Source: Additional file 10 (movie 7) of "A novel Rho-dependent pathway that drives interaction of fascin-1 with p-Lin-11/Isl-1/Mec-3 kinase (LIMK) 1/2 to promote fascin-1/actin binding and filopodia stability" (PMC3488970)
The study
The authors use cultured cells to ask whether signalling by the small GTPase Rho affects fascin-1, a protein that bundles actin filaments in thin cell protrusions called filopodia. They also examine LIM kinases (LIMK1 and LIMK2), enzymes that act on the actin cytoskeleton.

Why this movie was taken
It is one of a set comparing SW480 human colon carcinoma cells on laminin that express GFP alone, normal GFP-LIMK1 or a mutant GFP-LIMK1, each with red-tagged fascin-1. This live cell expresses GFP-LIMK1 D460A (labelled 460A), a form without catalytic activity. Large left panel: merge of GFP-LIMK1 D460A (green) and mRFP-fascin-1 (shown magenta); overlap looks white. The white box, 15 × 15 µm, is enlarged at right in greyscale: GFP above, RFP below. Live confocal imaging, one image every 2 s; the printed clock (min:s) runs from 00:00 to 02:18.

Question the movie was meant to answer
How do the cell edge and any filopodia behave over time in a cell expressing catalytically inactive LIMK1, and where are the two tagged proteins?

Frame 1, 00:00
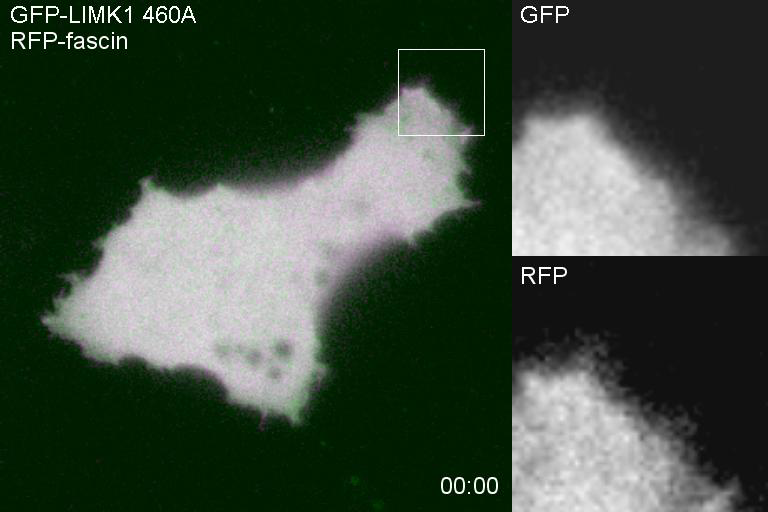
This SW480 carcinoma cell is attached and spread on laminin, with an edge shaped by the balance between actin assembly, bundling and disassembly. Fascin-1 crosslinks parallel actin filaments into the stiff bundles that support filopodia, and it cycles between filaments and a soluble pool. In other work, Rho acts through the kinase ROCK to activate LIM kinases, which phosphorylate and inhibit cofilin, a filament-severing protein. The D460A mutant lacks that kinase activity but keeps its other domains, so it could still bind partners. The movie therefore asks what the edge does when the extra LIMK1 cannot phosphorylate substrates; endogenous LIMKs are presumably still present.

At the start the cell is elongated, with a broad body joined to a narrower lobe. Short, tapered spikes crowd its corners and the end of the lobe, while the margins between are smooth and concave, probably under tension between adhesions. Both proteins fill the cytoplasm and overlap almost everywhere, apart from a few round spots that are probably vesicles or vacuoles. In the enlarged edge, fascin-1 extends into a faint, ragged fringe where the LIMK1 mutant gives only a weak haze. These may be fine filopodia, but no shaft is clearly resolved, and one frame cannot show whether they are dynamic.

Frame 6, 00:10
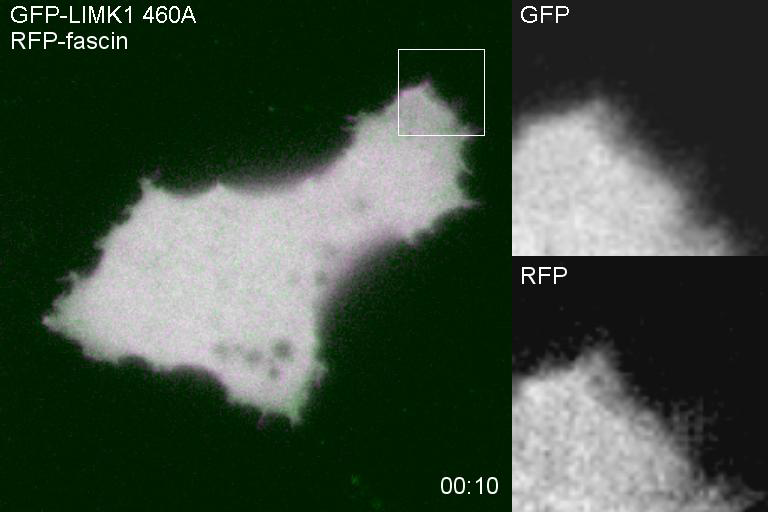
The corner at the tip of the lobe is reshaping from blunt to pointed, while the rest of the cell holds its outline, so protrusion is local rather than a general advance. A fascin-1-bearing spike becomes distinct from the fringe within the first 4 s. By 10 s its base has broadened and filled with fascin-1 and, more diffusely, the LIMK1 mutant, so the solid corner sits up to about 1 µm farther out. The spike's faint tip gains little or no length, suggesting that cytoplasm is filling in around an existing protrusion. Local actin assembly probably pushes the membrane outward there, with fascin-1 possibly bundling some of the filaments.

This supports the earlier suggestion of a fine filopodium, at least at this corner. Fascin-1's presence alone does not show that it is bound to actin, and the ragged signal along the adjoining flank changes too erratically to count as separate filopodia. The LIMK1 mutant shows no distinct enrichment in the spike.

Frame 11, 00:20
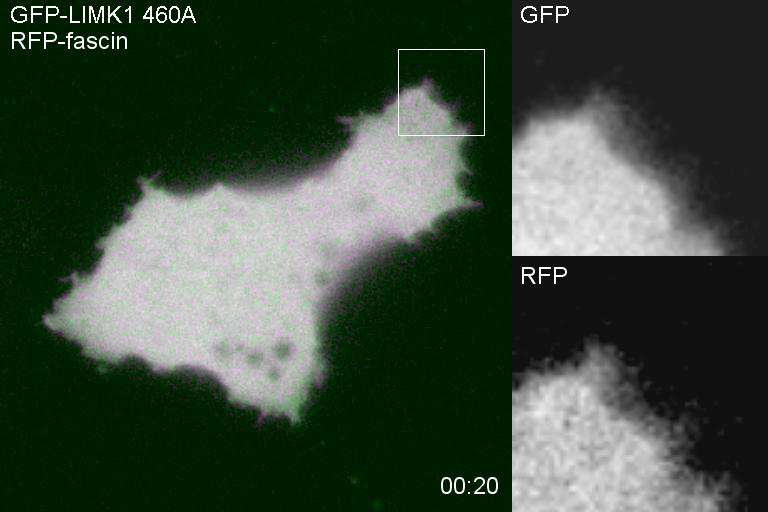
The lobe tip pulls its thicker cytoplasm back from the corner it had just filled, while the fascin-1-bearing spike stays in place. The spike is sharpest at about 14–16 s, and by 20 s its tip is blurrier but no farther out. The bright body edge beside it has withdrawn by roughly 1 µm, leaving a dimmer skirt with both proteins, probably a thin membrane fold or lamella. The earlier advance was therefore a brief fluctuation, not the start of sustained spreading. Local actin disassembly or myosin-driven contraction could draw the cytoplasm back while a more stable bundle holds the spike, though a small focus change could also dim the edge.

At the opposite shoulder of the lobe, a fine fascin-1-containing spike reaches out about 1 µm farther, so the cell can still extend thin protrusions with the inactive LIMK1 present. The mutant still shows no spike enrichment, and the main body keeps its outline.

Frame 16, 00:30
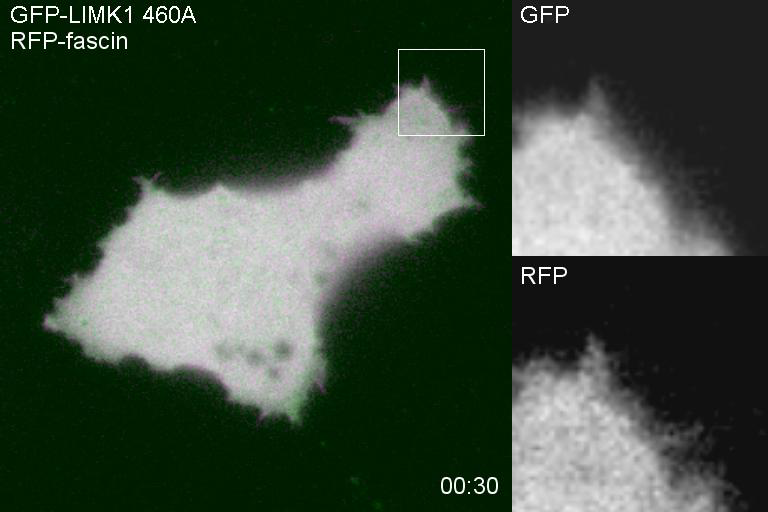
The lobe tip resolves its blurred corner into a slender filopodium-like spike. The dim skirt beside it narrows mostly between 22 and 24 s, leaving a shaft that sharpens by 28 s, its tip about 0.5 µm farther out. Because the thin membrane withdraws while the shaft persists, a bundled actin core probably resists the local retraction, though refocusing could contribute to the sharpening. Fascin-1 runs to the spike's tip, and the LIMK1 mutant is now faintly visible there too, more like a protein filling the available cytoplasm than one concentrated on the bundle.

At the lobe's opposite shoulder, the fascin-1-bearing spike keeps lengthening, by roughly 1–1.5 µm. This rate is within the range reported for filopodia and fits continued actin assembly at the tip. Fascin-1 wisps along the flank persist from 28 to 30 s and may be new filopodia, but they are barely above noise. The main body holds its shape, so remodelling remains confined to fine protrusions.

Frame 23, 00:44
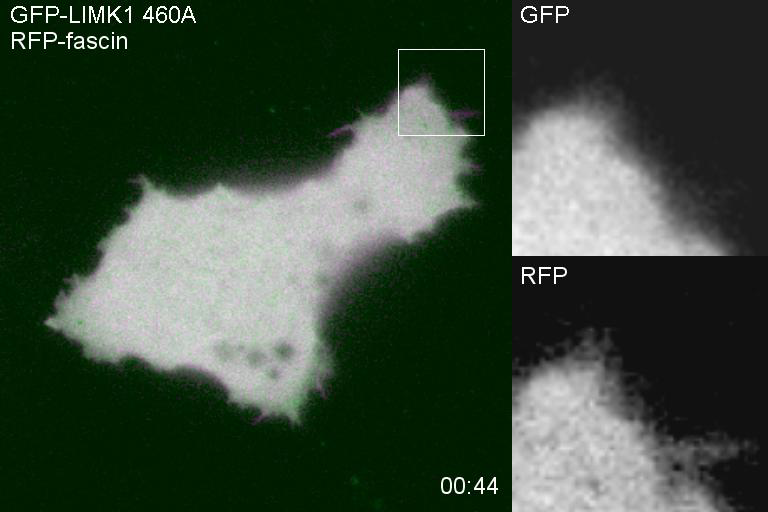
The lobe reveals a long filopodium on its flank, where wisps were only suspected: a fascin-1-rich shaft is traceable by 32 s, is sharpest at 36–40 s at roughly 5–6 µm, then blurs by 44 s. Most of that length appears within one 2 s interval, too fast for ordinary filopodial actin assembly. An existing filopodium therefore probably swung into the focal plane, and its changing angle supports this. It also slides about 1 µm along the margin, away from the lobe tip. Along the shaft, fascin-1 reaches about a third of its cytoplasmic brightness and the LIMK1 mutant only about a tenth, so fascin-1 is probably bound to the actin bundle rather than merely filling the cytoplasm.

The spike on the opposite shoulder pivots toward the main body, mostly between 30 and 36 s, its tip sweeping about 2.5 µm with little net lengthening. Bending forces or actin flow at its base could drive this. Lower on the filopodium's own flank, toward the neck, a shorter fascin-1-bearing spike also sharpens from about 32 s. At the lobe tip, the slender spike loses definition after 32 s, leaving a dim fringe at similar reach; its bundle may have loosened or tilted out of focus. The main body still holds its shape.

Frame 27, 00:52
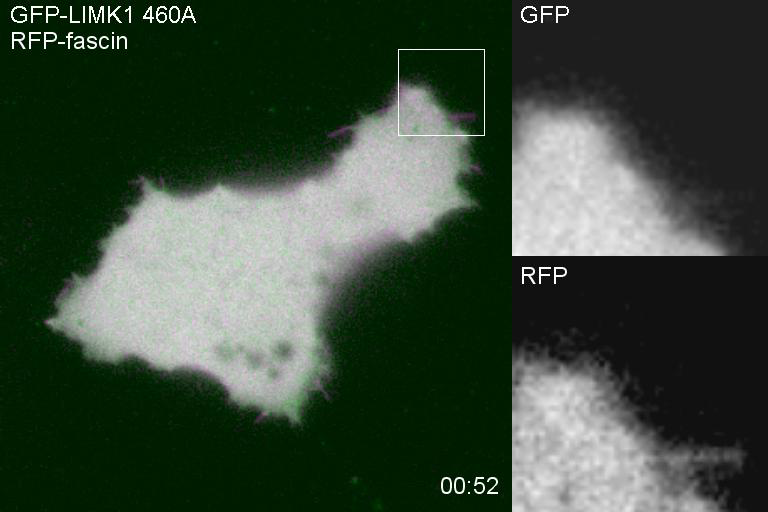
The lobe tip is redistributing its protrusion sideways: its pointed fringe recedes by about 1 µm while the margin just beside it, toward the opposite shoulder, fills outward by roughly 1–2 µm. The corner ends blunter, with both proteins in the new cytoplasm and fascin-1 reaching a little farther into its thin edge. Actin assembly has probably shifted along the membrane as the old protrusion lost support. That makes real withdrawal of the earlier spike more likely than tilt alone.

The flank filopodium, by contrast, holds its base and its 5–6 µm reach. Its shaft resharpens into a straight line by 48–50 s, then softens slightly, so the earlier blur was probably bending or a focus change rather than disassembly. A steady length could mean that tip assembly balances rearward flow, or simply a stalled bundle. Fascin-1 still outlines it, while the LIMK1 mutant gives only a faint trace at 48–50 s. The opposite-shoulder spike also persists, now straighter.

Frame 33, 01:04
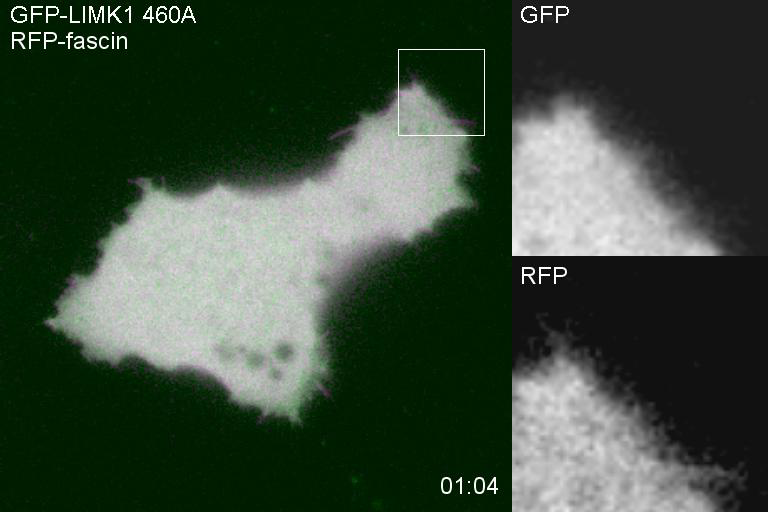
The lobe tip turns its blunt corner back into a point and grows a new fascin-1-bearing spike, so protrusion here is cyclic rather than lost. The corner stays rounded until about 58 s, then narrows. By 1:04 its solid apex sits roughly 0.5 µm farther out, with a faint spike about 1.5–2 µm beyond it, while the margin toward the opposite shoulder slips back slightly. Actin assembly has probably refocused at one spot, with fascin-1 bundling the new filaments. The LIMK1 mutant fills the corner but is barely detectable in the spike.

The flank filopodium blurs within 4 s, then reappears at 1:02 about 1 µm farther from the lobe tip, tilted back by about 10°. Its whole shaft has moved, so it slid along the margin as well as rotating, and only about 3.5–5 µm of it now stands clear of the cytoplasm. In other cells, lateral filopodia slide along the edge or toward the cell body, and a mechanical link to myosin activity there has been proposed (PMC2910478); rearward actin flow could carry this one too. The blurring itself may be focal drift. The opposite-shoulder spike and the main body barely change.

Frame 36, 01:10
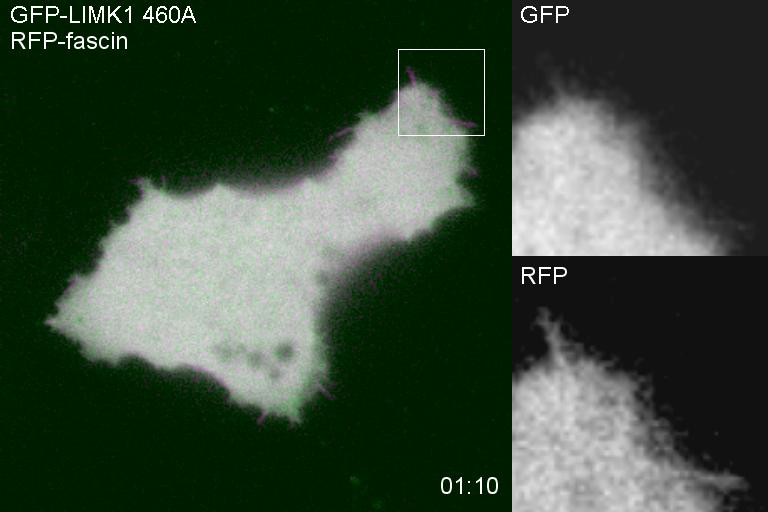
The lobe tip consolidates its new spike into a filopodium while the cytoplasm behind it spreads sideways. By 1:10 fascin-1 outlines a slender shaft of about 3 µm, its tip about 1 µm beyond the faint tip of 1:04. The tip holds still until 1:08, then gains that reach and most of its definition in a single 2 s step. That is about 0.5 µm/s, several times the median filopodial growth speed measured in another cell line (PMC11527427), and several spikes elsewhere sharpen at the same moment. The shaft therefore probably came into better focus as well as growing; fascin-1 may also be tightening the actin bundle.

The margin between this filopodium and the one on the flank bulges outward by 1–1.5 µm, filling with both proteins, while the apex at the shaft's base flattens. Actin assembly has probably broadened along the membrane again, repeating the earlier switch between pointed and blunt, but this time the filopodium persists. The LIMK1 mutant follows the cytoplasm and leaves only a faint trace in the shaft.

The flank filopodium softens and resharpens with similar reach, supporting tilt or focal drift over regrowth. The main body keeps its outline.

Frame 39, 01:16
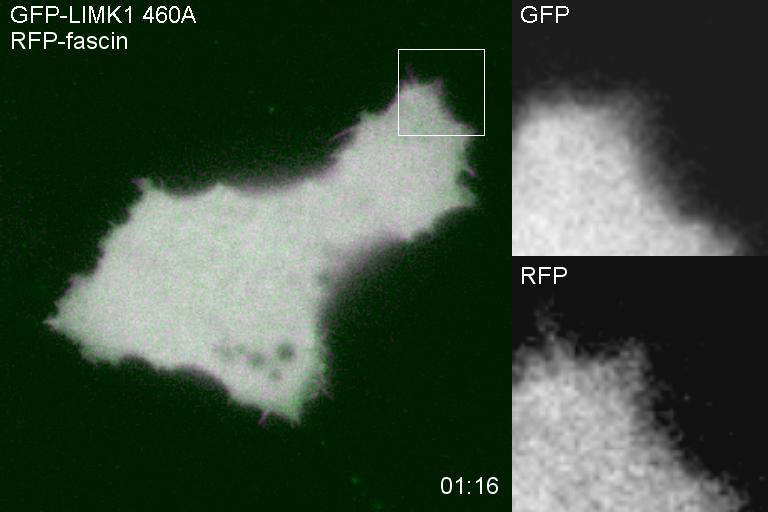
The lobe tip continues to broaden, changing from one filopodium-bearing apex into a flat front with two corners. The margin on the flank side of the spike fills outward from 1:12. By 1:14–1:16 it forms a ragged second corner about 5 µm from the spike and roughly 2 µm beyond its 1:10 position. Fascin-1 marks this corner's edge, while the LIMK1 mutant forms a dimmer skirt, as expected of a thin lamella pushed out by local actin assembly.

The spike's fascin-1 signal fades and widens from 1:12, but its faint tip keeps a similar reach. Its bundle may be loosening or losing fascin-1, though tilt or defocus could look the same, so the consolidation I described at 1:10 was at best brief. The flank filopodium also loses its distinct shaft as cytoplasm advances by about 1 µm around its base; engulfment and defocus may both contribute. The opposite-shoulder spike persists, and the main body holds its outline.

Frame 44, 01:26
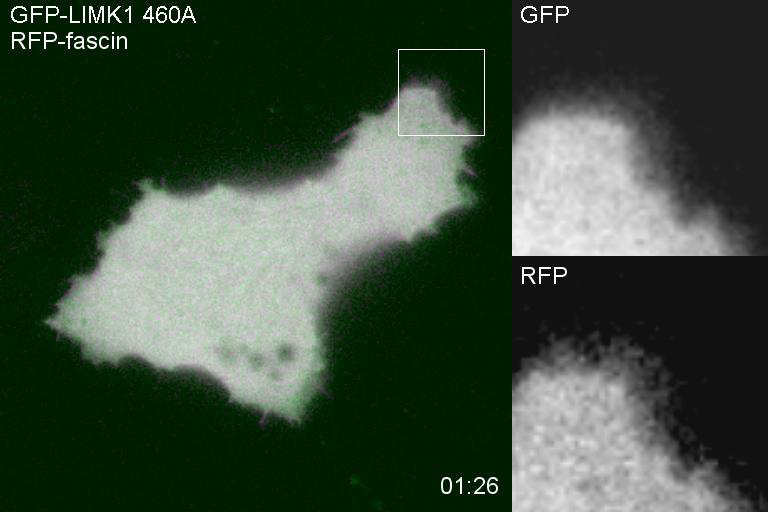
The lobe tip now withdraws the edge of the flat, two-cornered front it had just built and loses its spike. Fascin-1 still marks a distinct spike at 1:18. The spike is then a shorter stump by 1:20–1:22 and only a ragged fringe by 1:26, its reach cut by roughly 1.5 µm. That is fast for ordinary rearward actin flow, so the bundle probably disassembled, buckled or tilted out of focus.

At the flank-side corner the thin fascin-1 edge pulls in by up to about 1 µm. The thick cytoplasm, marked by the LIMK1 mutant, sinks only about 0.3 µm at the crown and fills up behind that corner by about 1 µm. The cell therefore trims its thin margin more than it retracts as a whole, and the front becomes steeper. Contraction or actin disassembly could drive the trimming; some defocus is also possible.

Lower on the flank, a small pointed bump stands out from 1:20, visible even with the LIMK1 mutant. It lies where the flank filopodium last stood, and the edge around it has moved slightly outward while a shallow notch opens beside it, so it is probably the remnant of that filopodium's base. The shaft itself does not reappear. The opposite-shoulder spike persists but leans closer to the margin.

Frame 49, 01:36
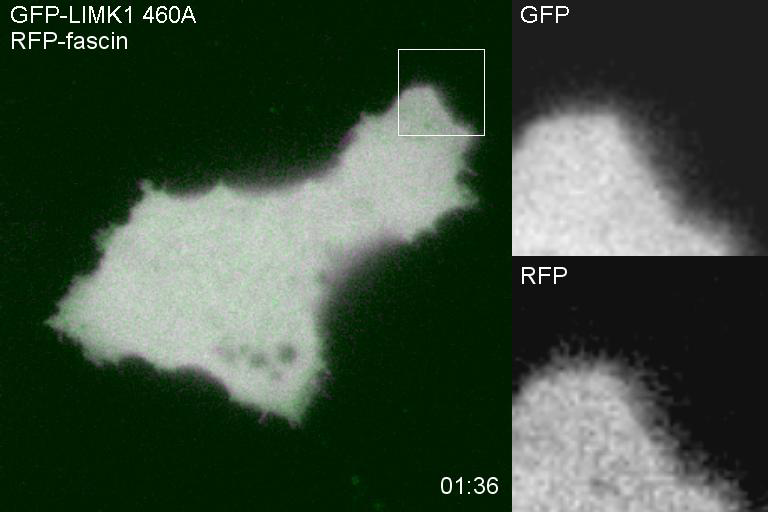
The lobe tip stops retreating and smooths into a rounded front without regrowing a filopodium, so this is a pause in its protrusion cycle. Its thick cytoplasm holds nearly the same reach, while the ragged fascin-1 fringe stays short and narrows slightly by 1:36. With no long bundle distinguishable, membrane tension is probably rounding the corner, and any actin assembly is too weak or too diffuse to push out a spike.

On the flank, cytoplasm carrying both proteins advances by up to about 1 µm into the notch, absorbing the small bump into an almost straight slope by 1:36. If the bump was the remnant of a filopodium base, the cell has now resorbed it. Modest local actin assembly or cytoplasmic flow could close so small a gap.

The opposite-shoulder spike, which had persisted for more than a minute while leaning steadily toward the main body, loses its distinct fascin-1 shaft from 1:34 and becomes a smear against the margin. This course suggests that it folded back onto the cell, though it may also have shortened or left focus. The main body keeps its outline.

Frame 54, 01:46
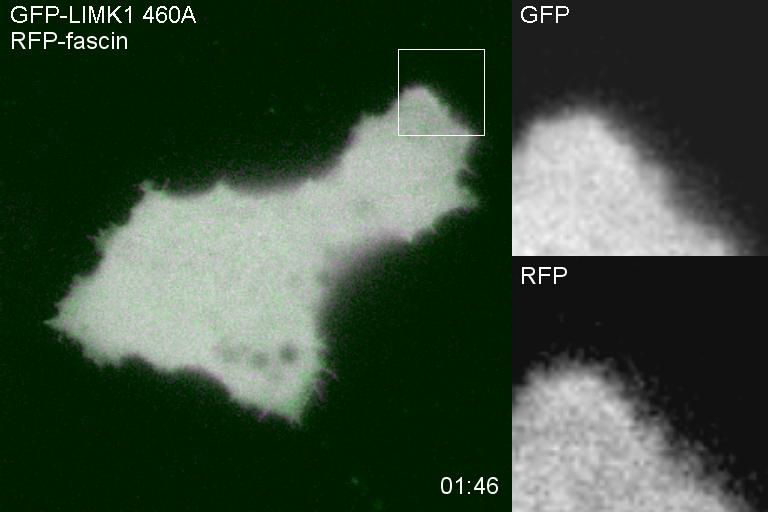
The lobe tip stays in its pause: it redistributes a little cytoplasm along its margin but rebuilds no filopodium. Its flattish crown narrows to a blunt apex at almost the same reach, as the shoulder facing the flank rounds off from about 1:40. Just below, the flank fills outward by roughly 0.5 µm into a straighter slope, and both proteins occupy the new profile. Membrane tension smoothing the edge, with weak actin assembly or cytoplasmic flow filling the hollow, could explain such a small, slow change.

Fascin-1 remains in a short, ragged fringe beyond the LIMK1 mutant's smoother edge. A wisp on the flank at 1:44 is gone 2 s later, so it gives no evidence of a stable bundle. The opposite-shoulder spike does not return.

The short fascin-1-bearing spike lower on the flank, present since about 0:32, stays distinct, and fine spikes remain at the body's corners. The quiet tip therefore reflects local regulation more than a cell-wide loss of thin protrusions.

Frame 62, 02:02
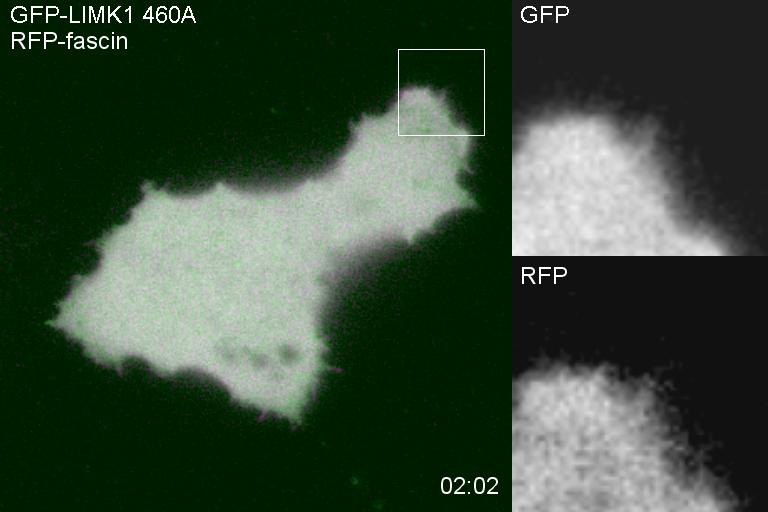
The lobe tip ends its pause by pushing out a new shoulder on its flank side, so protrusion restarts beside the apex while the apex itself barely advances. The slope begins to swell at about 1:52–1:54, becomes a distinct shoulder by 1:56, and by 2:00 stands as a small bump about 1.5 µm beyond its 1:46 position, with a notch between it and the apex. Local actin assembly probably drives this. It rebuilds the flat, two-cornered front of 1:14–1:16, which suggests that this margin repeatedly favours protrusion.

Fascin-1 forms a stubby spike in the bump at 2:00 but blurs into a ragged fringe 2 s later, so any bundle is short-lived or left focus. The LIMK1 mutant enters the bump as a dim skirt without obvious enrichment. Below the shoulder, the flank becomes slightly hollow as its edge draws in by roughly 0.5 µm, possibly through tension between the two corners. The persistent spike lower on the flank fades after about 1:50. The main body holds its outline and its short corner spikes.

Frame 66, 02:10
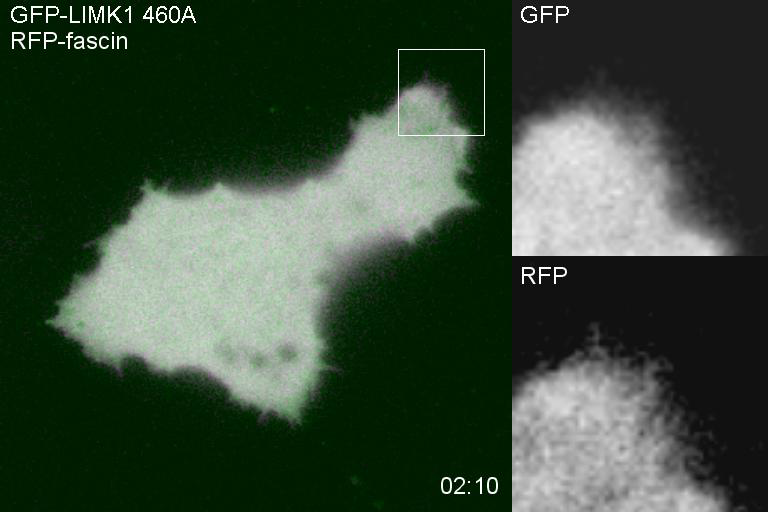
The lobe tip adds a filopodium-like spike at its apex while the new shoulder keeps advancing, so protrusion spreads from one site to two. A fascin-1-bearing nub appears at 2:04 and tapers to a point by 2:06. It looks broad and blunt at 2:08, then is slender by 2:10, its tip about 2 µm beyond the 2:02 margin. The gain is spread over the interval at about 0.2 µm/s, close to filopodial growth speeds measured in another cell line (PMC11527427), so actin assembly at the tip can account for it without a change of focus.

Both proteins meanwhile fill the notch beside the shoulder by about 0.5 µm, and the flank just below the shoulder moves out by roughly 1 µm. The front thus becomes a broad peak carrying the spike, again consistent with shifts between broad and pointed protrusion. The shoulder spike reappears at 2:04–2:06, so its blurring at 2:02 was more likely defocus than disassembly.

The LIMK1 mutant leaves at most a trace in the apical spike. The main body does not change.

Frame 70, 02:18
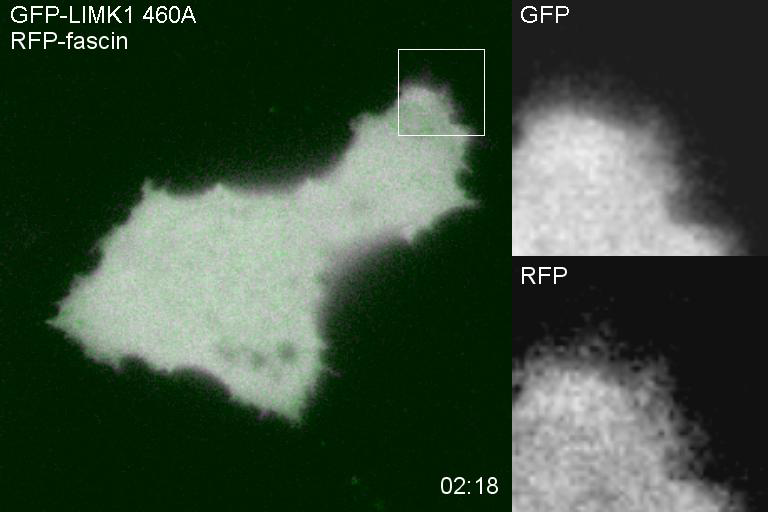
The lobe tip loosens its newest spike and spreads into a low, broad front, so the movie ends in the blunt phase of the same cycle. Fascin-1 outlines a slender shaft at 2:10, then a wider taper through 2:16, and only a diffuse fringe of similar reach by 2:18. The bundle may be splaying or losing fascin-1, but defocus could look the same. The thicker cytoplasm beneath it stays where it was, while a dim skirt containing both proteins fills the slope toward the opposite shoulder, reaching about 1 µm farther out by 2:18. The loss of the spike is therefore not a retraction of the tip; actin assembly has probably spread along that margin. The flank-side shoulder sharpens to a point at 2:16, then rounds again.

The main body and its short spikes persist. Over the whole movie, this cell still makes filopodia, but those at the tip are short-lived. Fascin-1 traces them best, while inactive LIMK1 stays largely cytoplasmic. Whether lost kinase activity causes this behaviour needs the companion cells.

